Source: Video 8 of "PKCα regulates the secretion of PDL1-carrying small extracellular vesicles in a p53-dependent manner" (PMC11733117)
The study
The authors film vesicle fusion at the surface of cultured human non-small cell lung cancer cells with pH-sensitive fluorescent reporters, and test what calcium and protein kinase C signalling do in it. Extracellular ATP, which binds P2Y receptors on the cell surface, is used as a stimulus.

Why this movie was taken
It is one of three calcium recordings with ATP: untreated cells, cells pretreated with EGTA, and cells pretreated with BAPTA-AM, a calcium chelator loaded into cells. This one is the BAPTA-AM condition (methods: 20 µM, 20 min, 37 °C). H1299 cells express the calcium indicator GCaMP6s (grey, brighter when cytosolic calcium rises). ATP is 100 µM Mg-ATP in Ringer buffer, applied by superfusion at room temperature; the time of addition in this file is not stated. Single panel, live-cell fluorescence microscopy. The printed clock runs 00:00 to 10:00, read as min:s from the stated 50× playback, so about 5 s per frame over 121 frames. No scale bar.

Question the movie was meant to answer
Does the calcium signal change in BAPTA-AM-pretreated cells during the recording with ATP, and if so when and in which cells?

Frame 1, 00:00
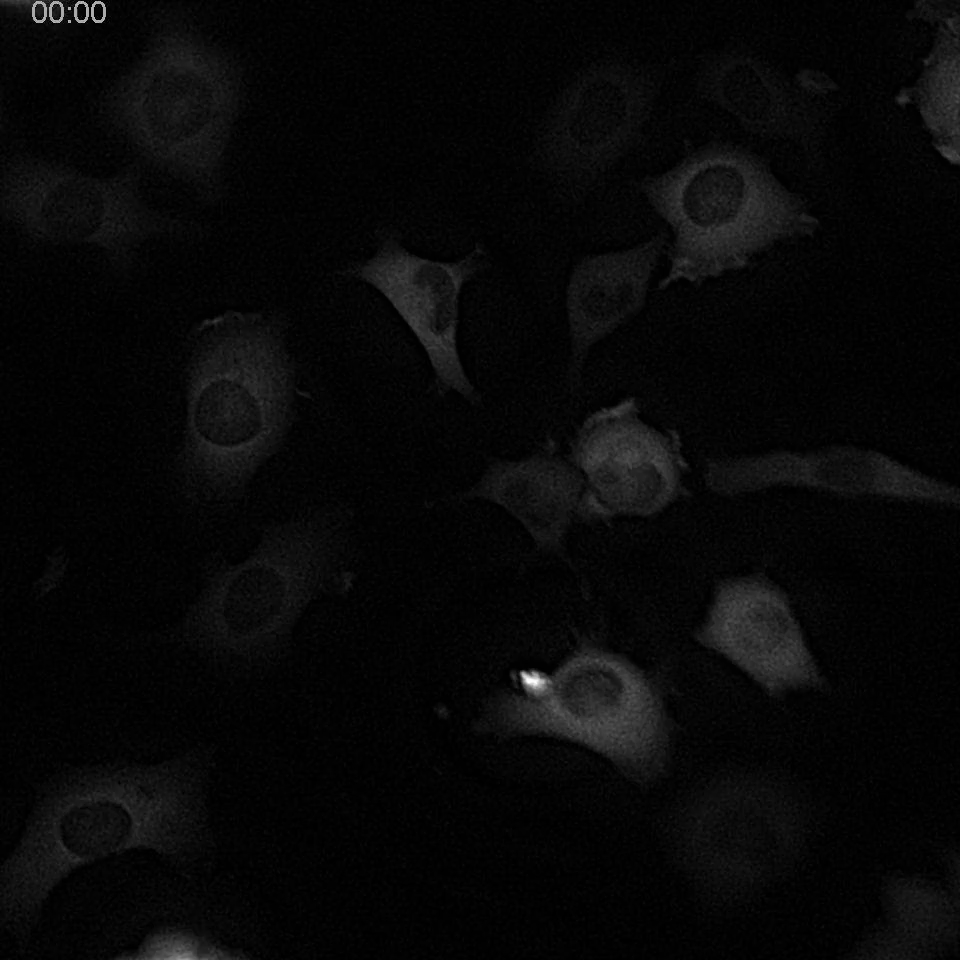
These H1299 lung cancer cells carry GCaMP6s, whose calmodulin module binds calcium and makes the attached fluorophore brighter. In most mammalian cells, ATP binding to Gq-coupled P2Y receptors activates phospholipase C. The IP3 it makes opens calcium channels in the ER, and store-operated entry across the plasma membrane can prolong the rise. Diacylglycerol, the other product, works with calcium to activate conventional PKCs (PMC12524819), which is how this signal could reach vesicle fusion. BAPTA, once its ester is cleaved inside the cell, binds calcium quickly and should blunt such a rise wherever the calcium comes from. The recording tests whether any ATP signal escapes that buffer; a small or slow rise could mean incomplete loading or saturated chelator.

Most cells look ready for that test: GCaMP6s is dim in the cytoplasm, most nuclei are darker because the sensor is largely excluded from them, and the spread shapes and ruffled edges suggest intact cells. Two places are far brighter: a clump beside one cell's nucleus, and a structure at the lower edge of the field, probably part of another cell. One frame cannot tell raised calcium from a high sensor level, a thick rounded shape or debris. It also cannot show that the spread cells are at rest, so each must serve as its own baseline.

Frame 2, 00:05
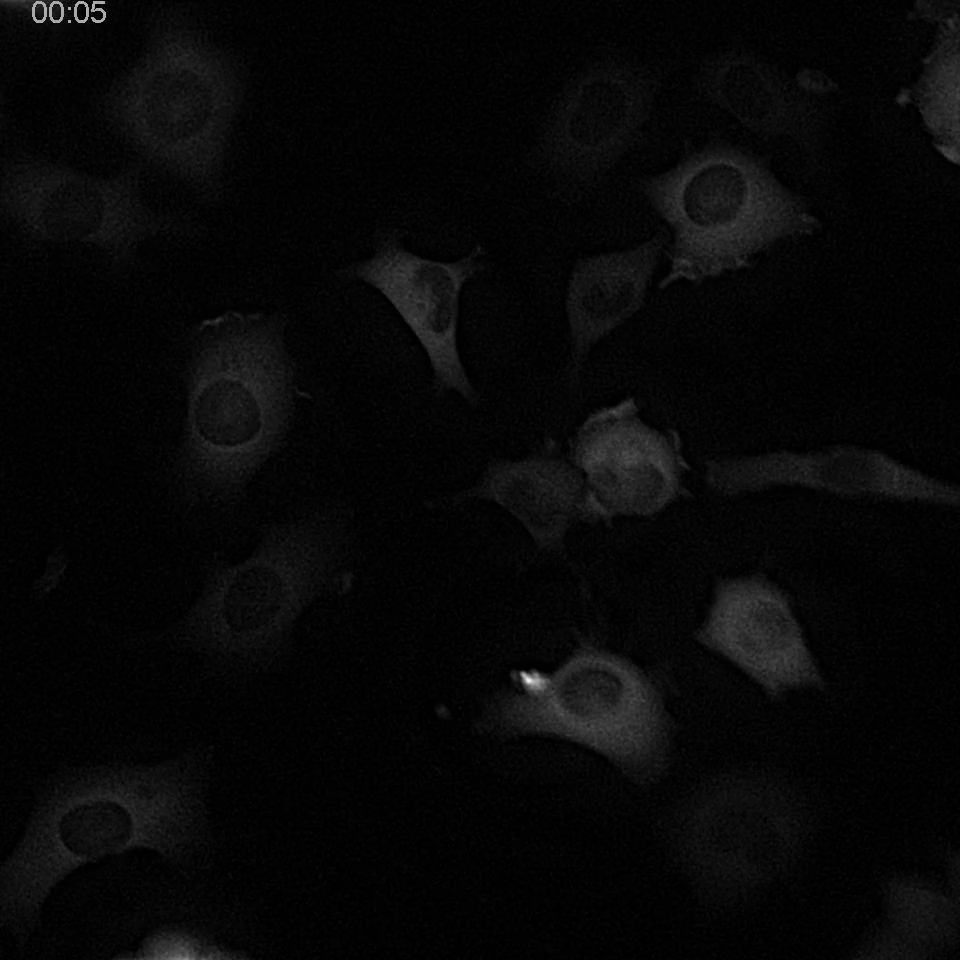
The cell beside the clump is losing calcium signal while most other cells barely change. In five seconds its cytoplasm and nucleus both lose about 15% of their GCaMP6s brightness, and the lower-edge structure loses about as much. The clump dims by more than a quarter over the part nearest this cell. The touching pair and the cells on the left lose only 2 to 4%, as mild bleaching would cause. So these three places probably began the recording with raised calcium that pumps, perhaps helped by BAPTA, are now clearing. Leakage of sensor would be a poorer explanation, since cytoplasm and nucleus fall together in an intact cell.

No cell brightens and no wave starts at a cell edge. A P2Y-driven release can fill a cytosol within seconds, so an ATP response could have shown between two frames like these. Its absence does not credit BAPTA, because ATP may not have reached the cells.

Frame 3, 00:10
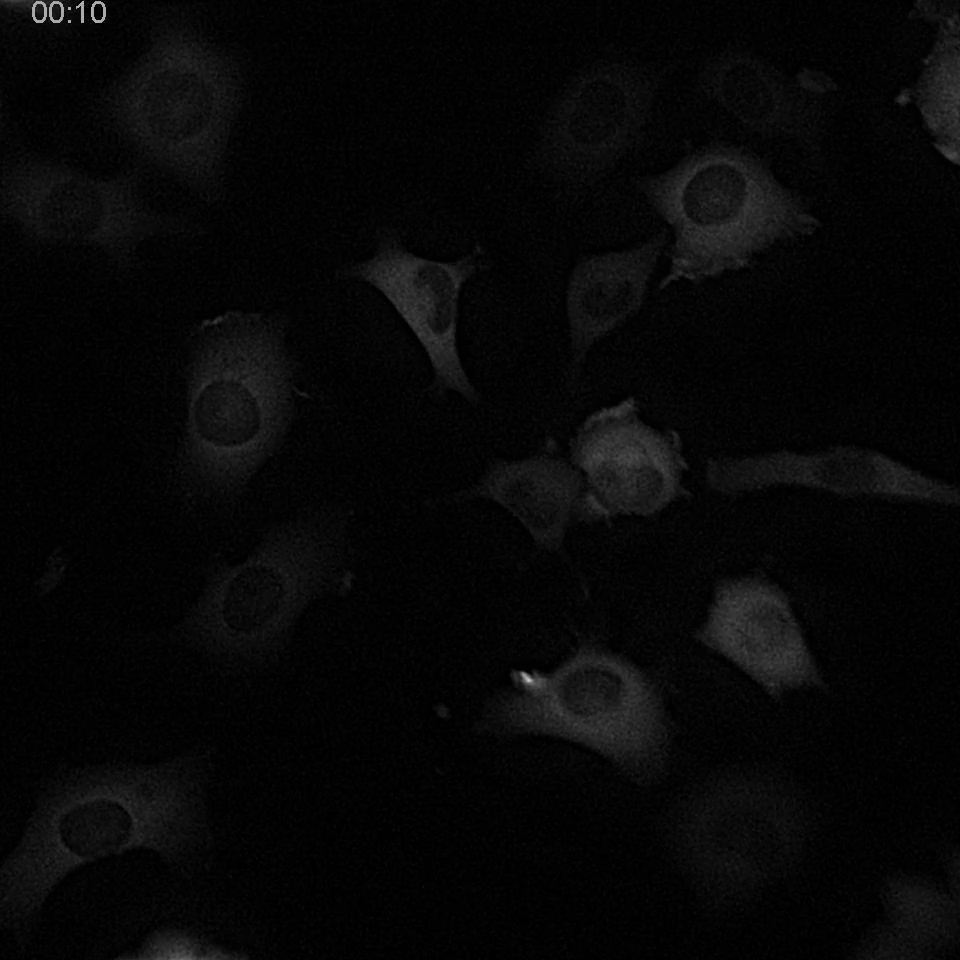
Calcium keeps falling in the cell beside the clump and in the lower-edge structure. Each has now lost about a third of its starting GCaMP6s signal in ten seconds, with cytoplasm and nucleus falling together in the spread cell. The brighter cell of the touching pair has lost only about 4%, so bleaching or a drop in illumination cannot account for it. The nuclear outline of the fading cell stays just as sharp, which argues against focus.

The clump dims and shrinks in step with its neighbour. Its broad part fades and leaves an elongated bright particle behind, so part of the clump probably holds working sensor whose calcium is also falling, while the particle may be debris or aggregated sensor. No cell brightens. The early fall suggests an event before filming, perhaps disturbance from handling or solution flow, and these first seconds are a poor baseline for these structures.

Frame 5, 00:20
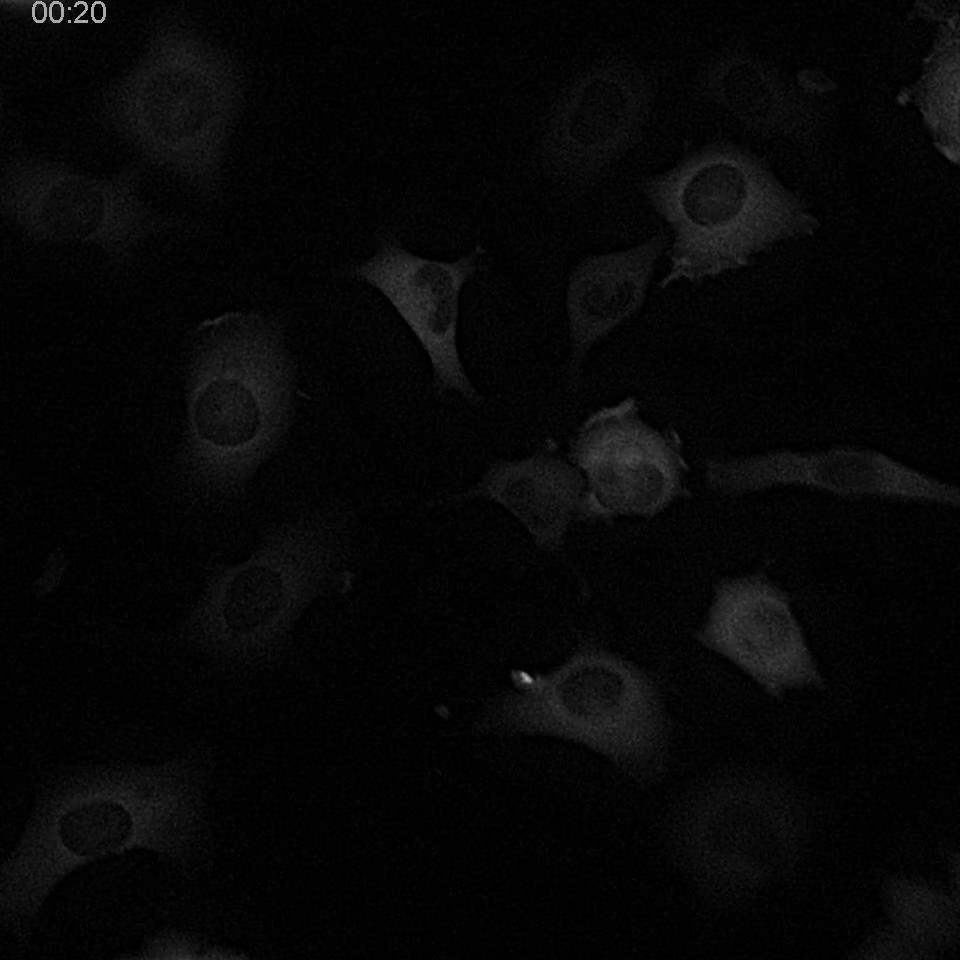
The cell beside the clump goes on clearing calcium: its cytoplasm and nucleus lose another quarter of their GCaMP6s signal in ten seconds and are now at about half their starting level. The lower-edge structure halves over the same interval. The touching pair loses about 3%, and the polygonal cell about 9%, so the polygonal cell may have begun slightly raised too.

This unevenness rules out bleaching alone, and the fading cell's nuclear border stays sharp, so a focal shift is unlikely. Half the signal is lost over roughly 15 to 20 seconds, whereas this sensor lets go of calcium at about 1 to 5 per second near room temperature (PMC5138832), so the decline follows the cell's own calcium removal by pumps or by BAPTA still capturing it. In the clump, the part nearest the cell is now dim and only the bright particle stands out. There is no sign of an ATP response.

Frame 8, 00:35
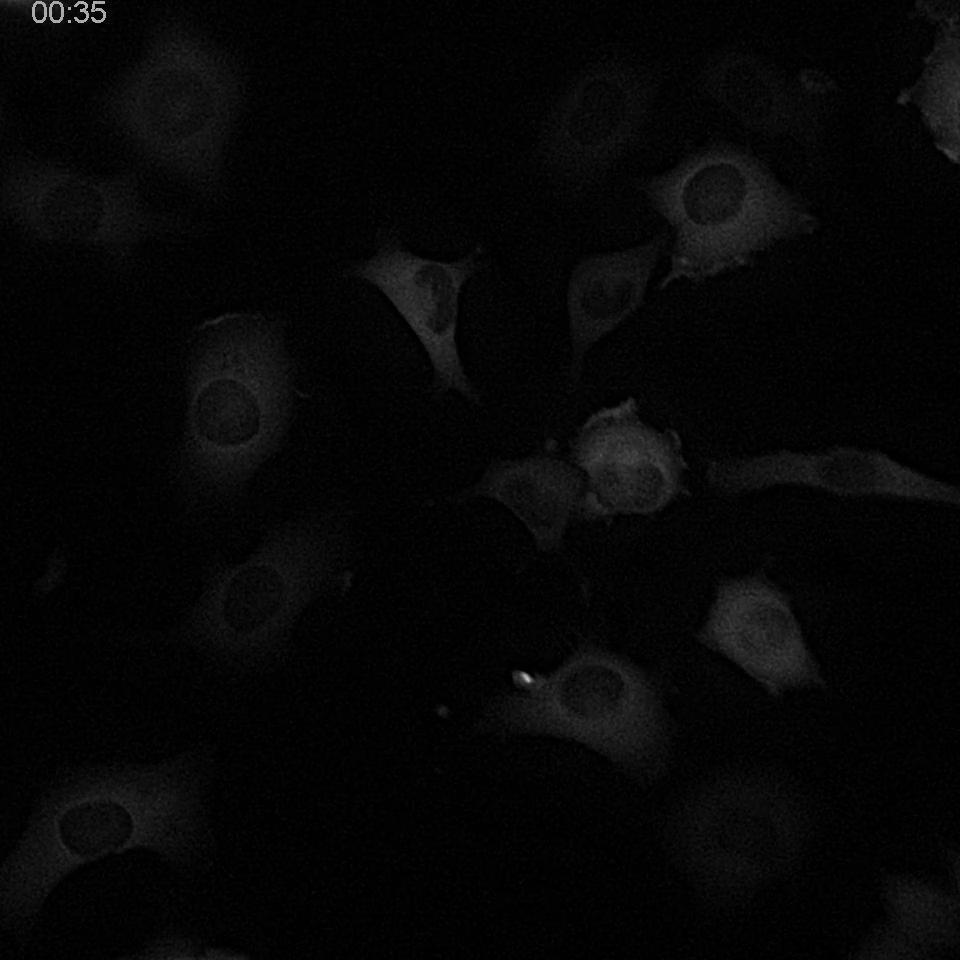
Most of the early calcium decline is over. The cell beside the clump loses only about 8% in these 15 seconds, close to the 5 to 9% lost by the pair, the upper right cell and the polygonal cell, so it has nearly rejoined the fade shared by the field. The lower-edge structure is still coming down, by a further 40% or so. The fast fall seen earlier in these two was therefore a local calcium recovery laid over a slow common loss.

That common loss fits photobleaching, though a slow fall in resting calcium as BAPTA keeps accumulating would look the same with a single-wavelength sensor. The bright particle in the clump persists after the part beside it has dimmed, so the particle's own brightness does not follow calcium. GCaMP6s rises in no cell, and with ATP's arrival unknown the silence cannot be credited to the chelator.

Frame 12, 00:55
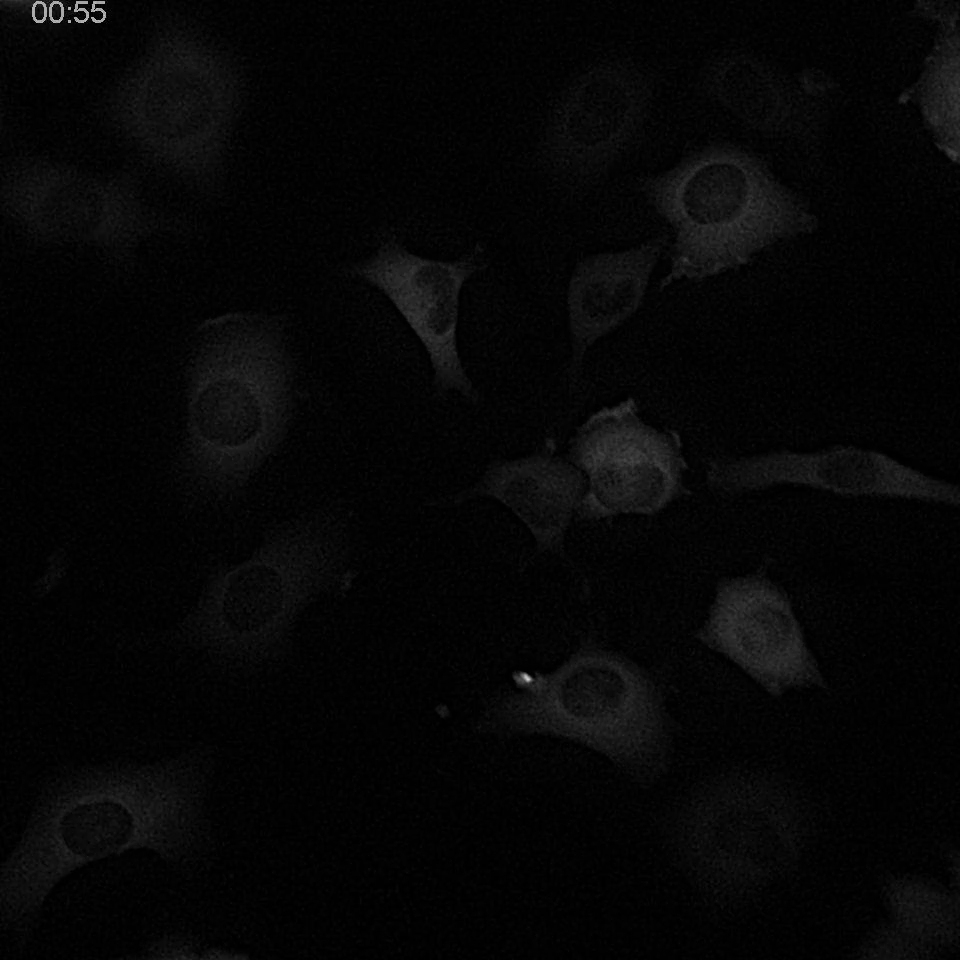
The cells are now close to resting calcium: GCaMP6s brightens in no cytoplasm or nucleus, and the lower-edge structure has almost finished its early fall. A response shorter than the 5-second spacing could be missed, but a sustained rise would not be. The shared fade continues at about 6 to 8% over these 20 seconds in nearly every cell, including the cell beside the clump. So even a loss fits bleaching best. The nuclear borders of two left-hand cells soften while others stay sharp, so some focal drift is also present, but cells that stay sharp fade just as much.

The brighter cell of the touching pair is still remodelling its edge: a compact bright fold beside its neighbour becomes a broader, fainter flap. Because GCaMP6s fills the cytosol, a thinning or spreading ruffle would change the local signal without any change in calcium. Its continuing movement suggests that this cell is alive, but the quiet still cannot be credited to BAPTA without knowing when ATP arrived.

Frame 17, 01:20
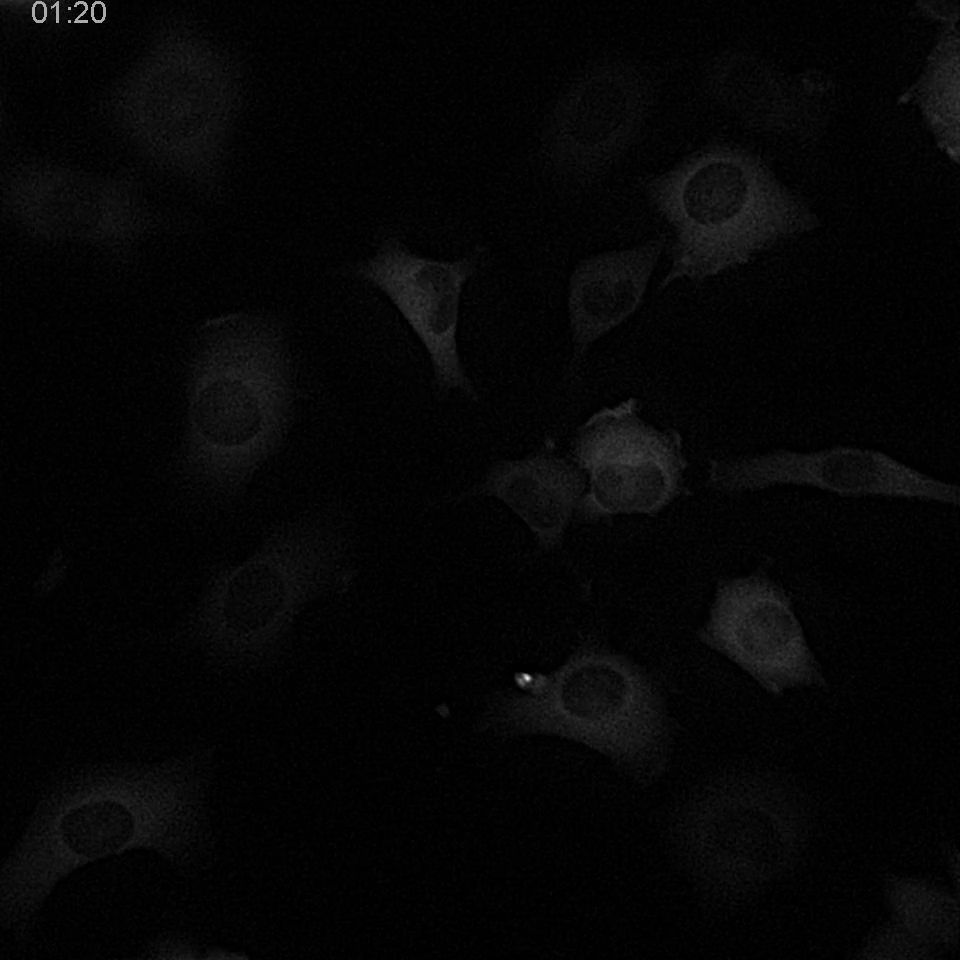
The cells stay at resting calcium through 01:20: GCaMP6s brightens in no cytoplasm or nucleus, and no rise appears at any 5-second sample. A strong, sustained P2Y response in unbuffered cells would be expected to stand out against a baseline like this. The silence therefore means either that ATP has not yet arrived or that BAPTA is holding the rise below what the sensor can report.

The shared fade goes on, at about 4 to 8% in these 25 seconds. Nuclear outlines on the left blur further, but the cell beside the clump becomes sharper and dims all the same, so bleaching explains the loss better than focal drift, and a fall in calcium is not needed.

The brighter cell of the touching pair keeps its ruffled margin with only small changes. The clump now resolves into a bright particle and a dim rounded part beside it, which may be a small cell or cell fragment now at low calcium.

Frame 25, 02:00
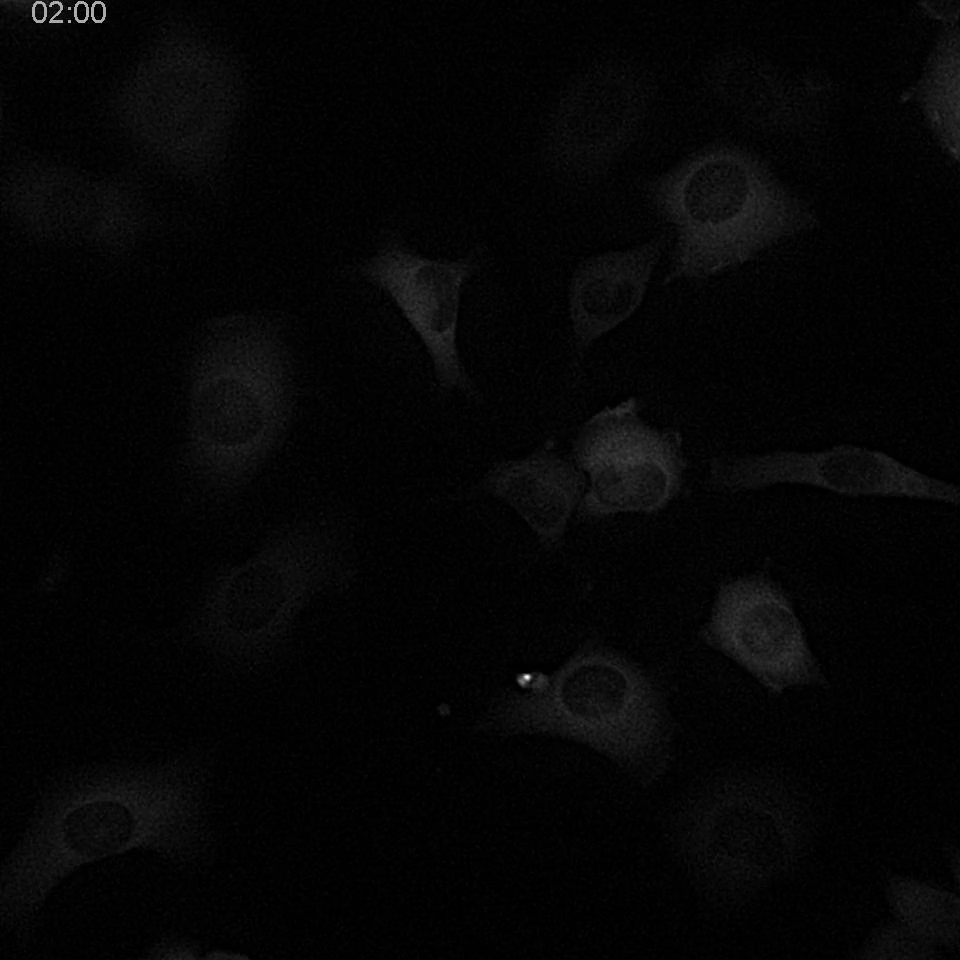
The cells remain at resting calcium through 02:00: GCaMP6s brightens in no cytoplasm or nucleus, so any rise was either very brief or below what the sensor can report. Since the early decline ended, no cell has oscillated spontaneously, which gives a usable baseline. It still does not test BAPTA, because ATP may not have arrived.

The slow dimming, about 5 to 8% in 40 seconds, remains similar in cells whose nuclei blur on the left and in the cell beside the clump, which becomes crisper. Focus is therefore drifting unevenly across the field, but bleaching is the simpler cause of the loss itself.

The clump now shows a bright particle next to a dim, rounded body. The body lies where the early fading was strongest, so it is probably a small rounded cell or cell fragment that holds sensor and has come back to low calcium, rather than inert debris.

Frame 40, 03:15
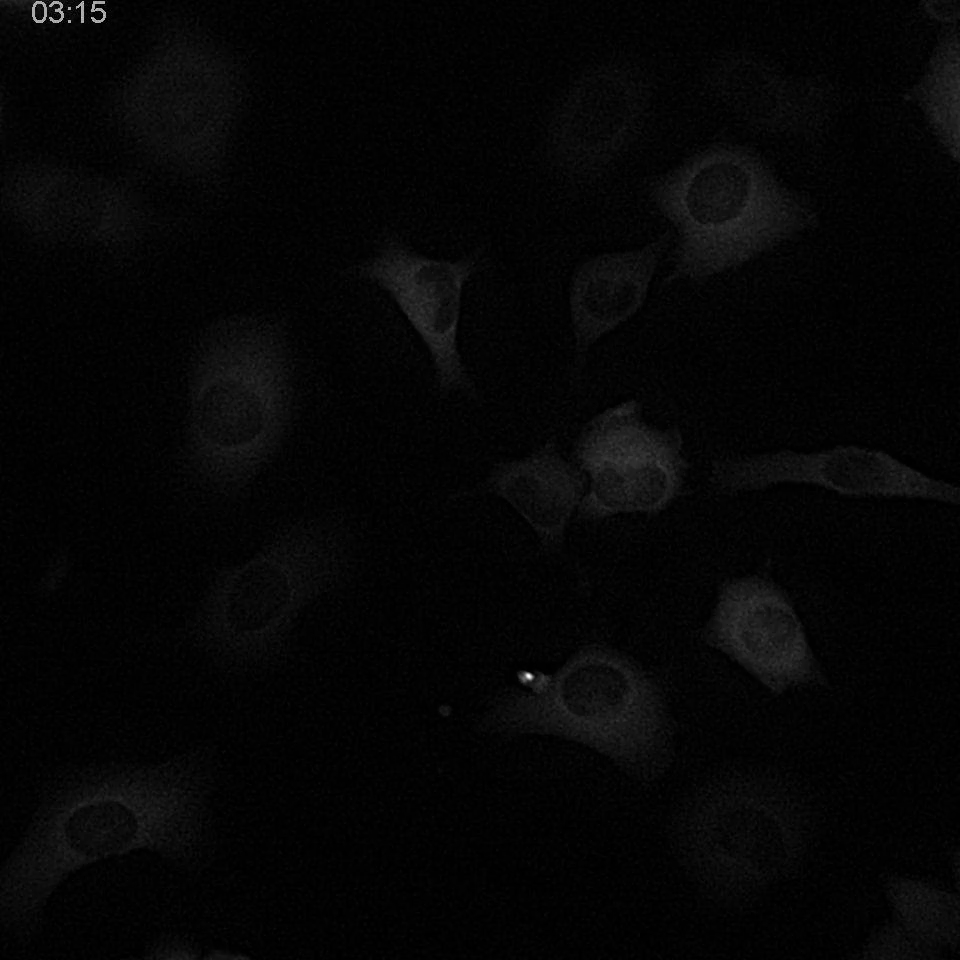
The cells remain at resting calcium through 03:15, and the slow fade has almost stopped. GCaMP6s brightens in no cell by more than a few percent, and no wave passes between the touching pair. At 03:05 the cell-free background steps up slightly across the whole field, and each cell gains about the same small amount. An even step like this is not a calcium response; it probably marks a solution switch or stray light.

The timing matters. In the untreated recording of this study, the background shifts at 03:00 and nearly every cell flares between 03:05 and 03:10. If this recording followed the same schedule, ATP has just arrived, and the lack of an immediate flare is the first sign here that BAPTA blunts the release. That schedule is inferred, so ATP arriving later remains possible.

The cell beside the clump loses a little of its crisp perinuclear rim while its cytoplasm stays about as bright, which fits focus. The brighter cell of the pair slowly reshapes its upper ruffle and keeps its contact.

